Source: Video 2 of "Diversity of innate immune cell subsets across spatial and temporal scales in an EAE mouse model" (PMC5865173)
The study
The authors induce experimental autoimmune encephalomyelitis (EAE, a mouse model of multiple sclerosis) by MOG immunisation in Thy1-CFP//LysM-EGFP//CD11c-EYFP reporter mice. They follow innate immune cells and axons in the spinal cord with flow cytometry, tissue sections and repeated two-photon imaging through an implanted glass window.

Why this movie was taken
It is part of the description of immune cell shape and motility in the dorsal white matter of live mice. Single panel, pseudo-coloured. Green: LysM-EGFP, a reporter for myeloid cells such as neutrophils and monocytes. Yellow: CD11c-EYFP, a reporter that can label activated microglia and dendritic cells, among others. Cells can carry both. In the paper's in vivo figure, red is blood vessels, cyan is CFP neurons and blue is dura mater collagen; whether the blue here is collagen or axons is not stated. The text cites the movie for EAE mice, but the day after induction, frame interval and scale are not given.

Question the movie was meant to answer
Do green and yellow cells change shape or position over time in the living spinal cord, and if so how?

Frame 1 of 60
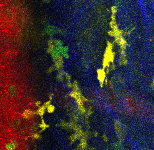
This is inflamed dorsal spinal cord, where blood-derived and resident innate immune cells meet along the border between vessel and tissue. In EAE, myelin-specific T cells drive local inflammation; from other work, neutrophils and monocytes leave the blood through activated venules, while microglia become activated and some infiltrating monocytes mature into CD11c-expressing, antigen-presenting cells. LysM-EGFP reports the myeloid arm and CD11c-EYFP the activated microglial or dendritic-like arm, so the movie can test which cells crawl, which only move their processes, and which stay put.

Here CD11c-EYFP cells dominate, and their shapes differ. Several are long and irregularly branched in the tissue; two very bright, compact, tapered bodies lie end to end, probably with high reporter expression. Beside the large vessel, a cell with thin, knobbed processes reaches toward or over the vessel wall, with a smooth round EYFP-positive body against it, either a separate rounded cell or a swelling of the same one. LysM-EGFP is sparser: a compact, lobed cell abuts or overlaps a dimmer CD11c-EYFP cell, with a fainter LysM-EGFP patch beyond it along the border. Rounded cells over the vessel lumen look mixed, but the plasma label overlapping LysM-EGFP would give the same blend, so they need not carry both reporters. Fibrous strands, collagen or axons, run through the tissue, and a fainter band, probably a smaller vessel, crosses below the bright pair. Shape alone suggests both motile and anchored cells; movement must decide.

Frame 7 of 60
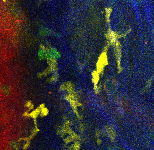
The cells are remodelling their shapes while mostly holding their ground: relative to fixed specks in the tissue, which shift together from bulk drift, most cell bodies barely move. The LysM-EGFP cell changes most: its compact lobes spread sideways across the dim CD11c-EYFP cell, mainly around frames 3 to 4, and it stays there. This fits a myeloid cell crawling over or probing its neighbour, though they may only overlap in depth.

The elongated CD11c-EYFP cell below withdraws its thin leading arm into a blunt, broad end, while the branched cell farther from the vessel lengthens one arm, probably by actin-driven process turnover. In the bright pair, the upper body slides toward the stationary lower one. At the vessel, the knobbed cell retracts one process and extends another; its round body stays attached, favouring a swelling of that cell. A bright round cell over the lumen creeps about its own width in six frames rather than flowing past, so it is probably adherent; it is nearly lost at frame 7, when the whole field also jumps, so a depth change may hide it.

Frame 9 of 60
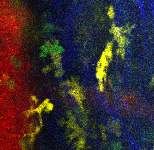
The CD11c-EYFP cells are still exploring locally with their processes rather than migrating: once the shared tissue drift is discounted, the round swelling and the branch points of the knobbed vessel-side cell stay in place. The branched cell reverses its earlier extension. Its arm along the bright pair thins, then shortens markedly by frame 9, while its body broadens, as if membrane and cytoplasm flow back into the soma, probably through actin disassembly and contraction. The bridge to its far tip fades too, though a slight focal shift could hide a thin process.

The bright pair loses its waist and becomes one continuous spindle with thin prongs at its lower end. This suggests tight apposition of two cells, or a single cell that was constricted; fusion cannot be inferred. At the vessel, the knobbed cell shrinks one knob while a neighbouring process reaches farther over the vessel edge. The LysM-EGFP cell reshapes its lobes but stays on its dim partner, so it is lingering rather than passing through.

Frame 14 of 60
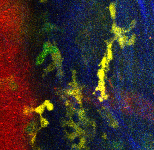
The cells now repolarise in place, each growing one process while withdrawing another. The LysM-EGFP cell gathers its lobes into a smooth arch and steadily extends one arm past its dim CD11c-EYFP partner toward the vessel, probably by actin-driven protrusion, yet its body still lingers there.

The bright CD11c-EYFP spindle pushes out a side lobe around frames 10 to 11 and absorbs it, then lengthens downward into a forked foot. Its waist briefly returns, so two closely apposed cells remain plausible. The branched cell regains the bridge to its far tip, swaps its shortened lower arm for a knobbed lateral one, and now touches or overlaps the spindle. The elongated cell regrows a thin arm from its blunted end while its opposite tail shortens, so my "leading arm" was really an exploratory process.

The vessel-side cell loses its upper knob, and its lower process swells. In the lumen, some rounded cells appear for single frames, probably carried by blood, but one dim round cell has kept its place since the start, so it is probably wall-adherent. Beside it a second, fainter cell, whose signal fits CD11c-EYFP seen through the plasma label, begins to spread. In EAE, monocytes are known to adhere to and crawl inside spinal cord vessels [PMC5332504].

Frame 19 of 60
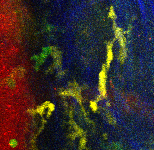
The bright CD11c-EYFP spindle converts its forked foot into a single bulb-tipped process. Between frames 15 and 17 the prongs merge into a lobed, ring-like pad, which then shifts sideways; by frame 19 a dense bulb hangs on a thin neck while the main body stays put. Cytoplasm probably flows into one winning protrusion as the others retract. The ring could be a cup sampling material, but no cargo is visible.

The LysM-EGFP cell is now starting to leave: it draws its trailing side off the dim partner and splits its vessel-facing front into two from frame 18, so its earlier lingering was temporary, though contact or overlap remains at one end.

The branched cell trades its lateral arm for a new lower one, and the elongated cell withdraws its thin arm. The vessel-side cell's round body bends into a hook, supporting a swollen process, while its lower knob thins. In the lumen, the dim round cell still holds its place as others pass in single frames, strengthening the case for adhesion. The second, CD11c-EYFP-like cell behaves differently: from frame 16 it stretches away from the round one toward the vessel border, as a crawling cell would.

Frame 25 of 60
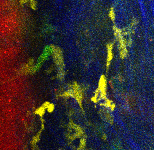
The bright CD11c-EYFP spindle now resolves into two cells, as the lower one abandons its single bulb. The bulb pushes farther out until frame 21, then empties while the opposite prong fills. By frame 25 a perforated, two-sided foot has formed, so the "winning protrusion" I described was temporary. Meanwhile the lower cell's rear retreats from its neighbour and their bridge thins almost to nothing, consistent with rear contraction, probably actomyosin-driven, and slight forward movement.

The LysM-EGFP cell merges its forked front into one smooth rod but keeps its rear on the dim partner, so its departure has stalled. The two cells over the lumen part ways. The round adherent one vanishes between frames 20 and 21, as if it detached into the flow. The CD11c-EYFP-like one moves its body to the vessel border, trailing a thin tail over the lumen, and reaches or overlaps the LysM-EGFP rod's tip by frame 25. This dim vessel-side cell may be exiting the vessel or crawling along its outer surface; this view cannot tell.

The branched cell builds a new, forked side arm, while the knobbed cell withdraws its vessel-facing process and thickens its lower one. Another CD11c-EYFP cell enters along the vessel border, suggesting that some cells there migrate.

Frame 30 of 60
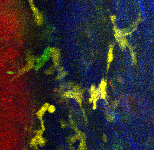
The cells beside the vessel now separate into two behaviours: one travels, while most others keep swapping processes. The CD11c-EYFP cell that entered along the vessel border stays bunched until frame 27, then stretches out and advances along the wall, which strengthens the case for crawling there.

The bright lower cell reverses again. It extends its vessel-side prong until frame 28 while the opposite one withers, then shortens the winner and spreads a broad lobe toward the vessel by frame 30, probably redirecting actin assembly. A thin bridge to its neighbour persists. The branched cell merges its forked side arm into one slender process, pulls in its blunt lower end and grows a new arm from that side.

The LysM-EGFP rod thickens but stays on its partner. The dim vessel-side cell keeps its body beside the rod's tip while a thin tail lies over the vessel, as a trailing rear or a probing process might. The knobbed cell's round swelling narrows at its neck, so a separate attached cell becomes plausible again.

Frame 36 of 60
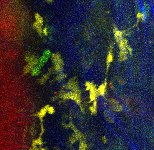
The bright lower CD11c-EYFP cell briefly probes its dimmer, elongated neighbour, then withdraws. Its vessel-facing lobe extends a bulb-tipped process that reaches or overlaps that neighbour at frame 32. The neck thins while the bulb persists, and by frame 36 the bulb is gone while a new upper lobe and a swollen lower prong have formed. This suggests transient sampling or contact, probably through local actin assembly and retraction; no transfer of material is visible. A small loop closes around frames 34 to 35 and reopens.

The border-crawling CD11c-EYFP cell draws in its long rear and bunches up farther along the vessel, a plausible extend-then-contract step. The dim vessel-side cell steadily retracts its tail from over the vessel, gathering beside the LysM-EGFP rod, whose other end now barely meets its old partner. The branched cell changes axis: it pulls in its original upper tip and lower arm, broadening its body, while its side arm stretches into a thin tether whose compact tip comes to rest at a bright fibrous strand, perhaps an anchor. The knobbed cell's round end becomes lobed and continuous with its arm, again favouring a swelling.

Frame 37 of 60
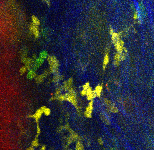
The bright CD11c-EYFP pair loses its visible bridge, but this is more likely a change in depth than a broken contact. In the same frame the whole field jumps sideways, the plasma label and the stationary upper cell dim, and the branched cell's tether fades, all of which a shift of the focal plane would produce. Retraction of a contact between two cells is possible but cannot be inferred here.

The lower cell stays bright, so its own changes are better supported. It broadens its new upper lobe into two knobs while its body shortens and its lower prong fills into a more even column, probably through local actin assembly and contraction. The LysM-EGFP rod stays in place but becomes uneven, narrowing between thicker segments. The border-crawling cell loses its small side knob with little displacement, so it is pausing rather than advancing steadily.

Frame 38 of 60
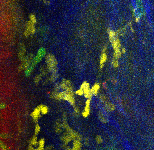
The bright lower CD11c-EYFP cell starts probing toward the vessel again. Its two-knobbed upper region separates into a short upper lobe and a pointed lobe that extends toward the dimmer elongated neighbour, stopping just short of it. Its lower prong keeps its length but thins at the neck and swells at the end, so cytoplasm is probably being pushed into both tips. The bridge to the stationary upper cell is still not visible, although the branched cell's equally fine tether can be seen again. The field remains displaced and the upper cell remains dimmer than before, so depth could still hide a fine strand and the fate of this contact is open.

The knobbed vessel-side cell drops its thin vessel-facing process, and an upright prong lengthens near its lower arm. This again looks like process exchange around a fixed body. The LysM-EGFP rod smooths out without travelling, so its unevenness was brief. The dim cell beside it loses the bright knob nearest the vessel, probably by retraction. The border-crawling cell remains paused.

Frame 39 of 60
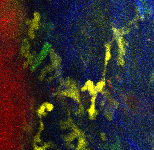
The bright CD11c-EYFP pair is linked again: a thin strand runs from the upper cell's tail to the outer lobe of the lower cell. It returns in the one frame in which the field moves back most of the way and the upper cell and plasma label regain their brightness, so the strand probably persisted just outside the focal plane. Regrowth of a whole contact within one frame is less likely. The branched cell dims and slims while its tether strengthens, as a changed depth would also produce.

Relative to its neighbours, the lower cell keeps both upper lobes, and its probe toward the dimmer elongated cell does not advance. Its lower prong lengthens and fills at the tip, probably through continued protrusion. The vessel-side cell's neck thins, and its upright prong gives way to a sideways one, though depth may contribute. The LysM-EGFP rod stays parked. The border-crawling cell narrows and stretches slightly, perhaps ending its pause.

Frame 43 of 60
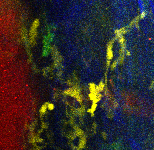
The LysM-EGFP cell ends its long pause by repolarising. It shortens its vessel-facing arm from frame 40, becomes lobed by frame 42, then stretches in the opposite direction along the vessel border until it meets or overlaps the dim LysM-EGFP patch that has lain there since the start. Its former tip is now clearly withdrawn, as expected if rear contraction follows a new front. Beside it, the border-crawling CD11c-EYFP cell has resumed its journey, moving about a third of its length in four frames. The dim vessel-side cell, no longer bunched, thins into a strand along the wall that runs on from the crawler, so the two can no longer be told apart with confidence.

The bright lower CD11c-EYFP cell abandons its probe toward the elongated neighbour. It briefly lengthens its lower prong, then fills its middle, with a side bulge at frame 42, leaving a thick, ragged body; cytoplasm is probably flowing back from its arms. The upper cell's fine strand now runs past the outer lobe, so the "bridge" may be that cell's own process overlapping its neighbour. The branched cell slims and hooks a new arm toward the upper cell.

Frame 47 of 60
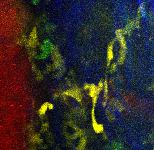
The bright lower CD11c-EYFP cell now commits its contents to one long protrusion instead of pooling them in its body. A bulb pinches out below it at frame 44 and advances steadily on a thinning neck. By frame 47 the bulb has swollen and turned away from the vessel, while the upper body has narrowed and a small lobe points back toward the vessel. Cytoplasm is probably driven into the tip by rear contraction and local actin assembly. The body has not followed, so this could precede either migration or another retraction.

The upper cell's strand runs beside the outer lobe as a separate line, favouring overlap over a true bridge. The LysM-EGFP cell draws off the dim patch and compacts, then from frame 46 grows a foot toward the vessel, so its stretch along the border was not lasting repolarisation. The border-crawling CD11c-EYFP cell keeps advancing as its rear draws up behind it, and it now passes alongside the LysM-EGFP cell. At frame 47 a second LysM-EGFP cell appears at the vessel border where that crawler first came in, so this border may serve as a route for more than one cell type. The knobbed cell's hooked end stays anchored; its lower arm brightens and fades, possibly through focus.

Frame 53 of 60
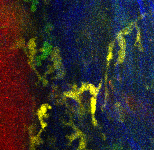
The bright lower CD11c-EYFP cell calls off its long protrusion, so the bulb led to retraction, not migration. The bulb first turns a toe away from the vessel (frames 48 to 49), then empties from frame 50 as the thin neck fills into a thick column and the tip shortens. Cytoplasm is probably squeezed back toward the body by contraction. Its upper lobe meanwhile reaches toward the elongated neighbour, turns ragged and upright at frames 51 to 52, then arches over by frame 53 to touch or overlap it again.

The branched cell opens its loop by losing the lower link, while a new forked side arm grows steadily from frame 48. The LysM-EGFP cell lengthens its foot toward the vessel border with little movement of its body. Migration continues along that border: the crawling CD11c-EYFP cell now lies level with the LysM-EGFP cell, having travelled more than its own length since its pause, and the newly arrived LysM-EGFP cell edges farther in behind it. The knobbed cell's lower arm stays continuous with its hooked end, favouring one cell. In the lumen, a rounded cell is seen at nearby positions in frames 50 and 51, then disappears, perhaps after brief adhesion.

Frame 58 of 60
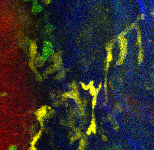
The bright lower CD11c-EYFP cell swings its contents outward again, now into both ends at once. It peels its arched arm off the elongated neighbour: the tip turns up at frames 54 to 55, separates by frame 56, then shortens into a hook by frame 58, so this contact was also brief. Meanwhile its lower tip swells, hangs as a bulb on a barely visible neck at frame 55, and spreads into a forked foot farther out as the column above thins. Cytoplasm is probably being squeezed through the neck into a newly assembling actin-rich tip. The retraction I called the end of that protrusion was only one phase of a repeating cycle along much the same path.

The LysM-EGFP cell withdraws its foot by about frame 55 and compacts in place. Beside it, the border-crawling CD11c-EYFP cell nearly stops, while the second LysM-EGFP cell advances slowly and broadens farther back along the border. The branched cell steadily lengthens its side arm, whose fork resolves into one process. The knobbed cell's lower arm smooths and brightens, from inflowing cytoplasm or better focus.

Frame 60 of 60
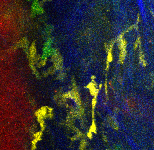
The bright lower CD11c-EYFP cell finishes pulling back from its elongated neighbour and is already starting another probe. Its hook toward the vessel shrinks to a short spike by frame 60 while the upper body broadens, as if the arm's contents flowed back into it, and a small knob rises on a narrow neck. Its lower foot stays extended, with one toe lengthening slightly as the other shortens.

The LysM-EGFP cell uncurls from its compact form and stretches along the vessel border until it again meets or overlaps the dim patch beyond it, while the second LysM-EGFP cell widens farther along the border. The branched cell's side arm forks again and its tip turns outward, so its single process was temporary. The knobbed cell's lower arm grows a side lobe and its round end curls into a small loop.

Across the movie, most CD11c-EYFP cells exchange processes around nearly fixed bodies, while the vessel border carries real traffic: one CD11c-EYFP cell crawled along it, another reached it from over the lumen, and a LysM-EGFP cell entered late. This fits local surveillance in the tissue beside a route of migration, though shape alone cannot identify microglia or dendritic cells.

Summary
In this inflamed EAE cord, most innate cells in the tissue repeatedly rebuild their processes around slowly moving bodies, probably by actin-driven protrusion followed by contraction and backflow of cytoplasm, while several cells travel at the vessel border. The clock time is unknown, so timing is in frames. The bright lower CD11c-EYFP cell starts tightly apposed to its upper neighbour, forms a bulb by frame 19, and by frame 37 has moved roughly a body length away and become multi-lobed. It touches or overlaps a dimmer, elongated cell around frames 32 and 53, withdrawing each time. It extends a lower protrusion in frames 44–47, shortens it by 53 and re-extends it by 58–60. Its upper neighbour keeps its place but puts out a long, thin process. The branched cell swaps arms, and from about frame 33 one reaches a bright fibrous strand; the knobbed vessel-side cell remodels around an anchored body. Over the lumen, a round cell stays put until it vanishes after frame 20, while a CD11c-EYFP-like cell beside it moves to the vessel border by 25. The LysM-EGFP cell extends toward the vessel in frames 11–19, reverses by 43 and ends near its starting place. One CD11c-EYFP cell enters along the vessel border, pauses around 37–39, then crawls more than its own length farther by 53 and nearly stops beside the LysM-EGFP cell. A second LysM-EGFP cell enters along the same border from frame 47.

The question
Yes: both reporter populations change shape, and some cells change position. CD11c-EYFP cells mostly extend, fork and retract processes with little body movement (frames 1, 19, 37 and 60), although the bright lower cell shifts over frames 19–37, one cell reaches the border from over the lumen in 16–25, and another crawls along it over 25–53. The tracked LysM-EGFP cell changes from lobed to rod-like and moves out and back (1, 19, 37, 43 and 60). The pattern resembles that in the same two reporters in mouse glioma at day 21, where CD11c-EYFP bodies were immobile with scanning processes and LysM-EGFP cells were highly motile [PMC4872227], but here the farthest-tracked traveller is a CD11c-EYFP cell. The movie answers clearly for shape and partly for motility. Few LysM-EGFP cells are followed, depth shifts (notably at 7–8 and 37–38) can hide fine processes, and without scale or interval speeds cannot be measured. Reporter signal alone cannot separate microglia, dendritic cells and monocyte-derived cells, and over the lumen the plasma label makes double expression unreadable.

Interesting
First, the bright lower cell re-extends along much the same path in frames 44–60. Local matrix, axons or an attractant might guide it. The repetition is clear; the cause is a guess. Higher-resolution 3D imaging with labelled axons and collagen, plus local ATP or chemokine blockade, could test this.

Second, a cell over the lumen stays fixed for 20 frames while its CD11c-EYFP-like companion spreads to the border and leaves a tail over the vessel until about frame 36. Monocytes crawl inside spinal cord vessels in EAE [PMC5332504], so this could be exit from the blood, or crawling on the outer wall. The movement is clear; the side of the wall is not. Dense z-stacks with a labelled endothelium would decide.

Third, the vessel border looks like a route: a CD11c-EYFP cell crawls along it (25–53), a LysM-EGFP cell follows (47–60), and the tracked LysM-EGFP cell makes excursions there yet stays near the same dim CD11c-EYFP cell, while the knobbed cell stays anchored. The perivascular space or a local chemokine might channel them, but this rests on few cells. Fate-mapped microglia, labelled monocytes, comparison with randomised tracks and integrin blockade could test it.

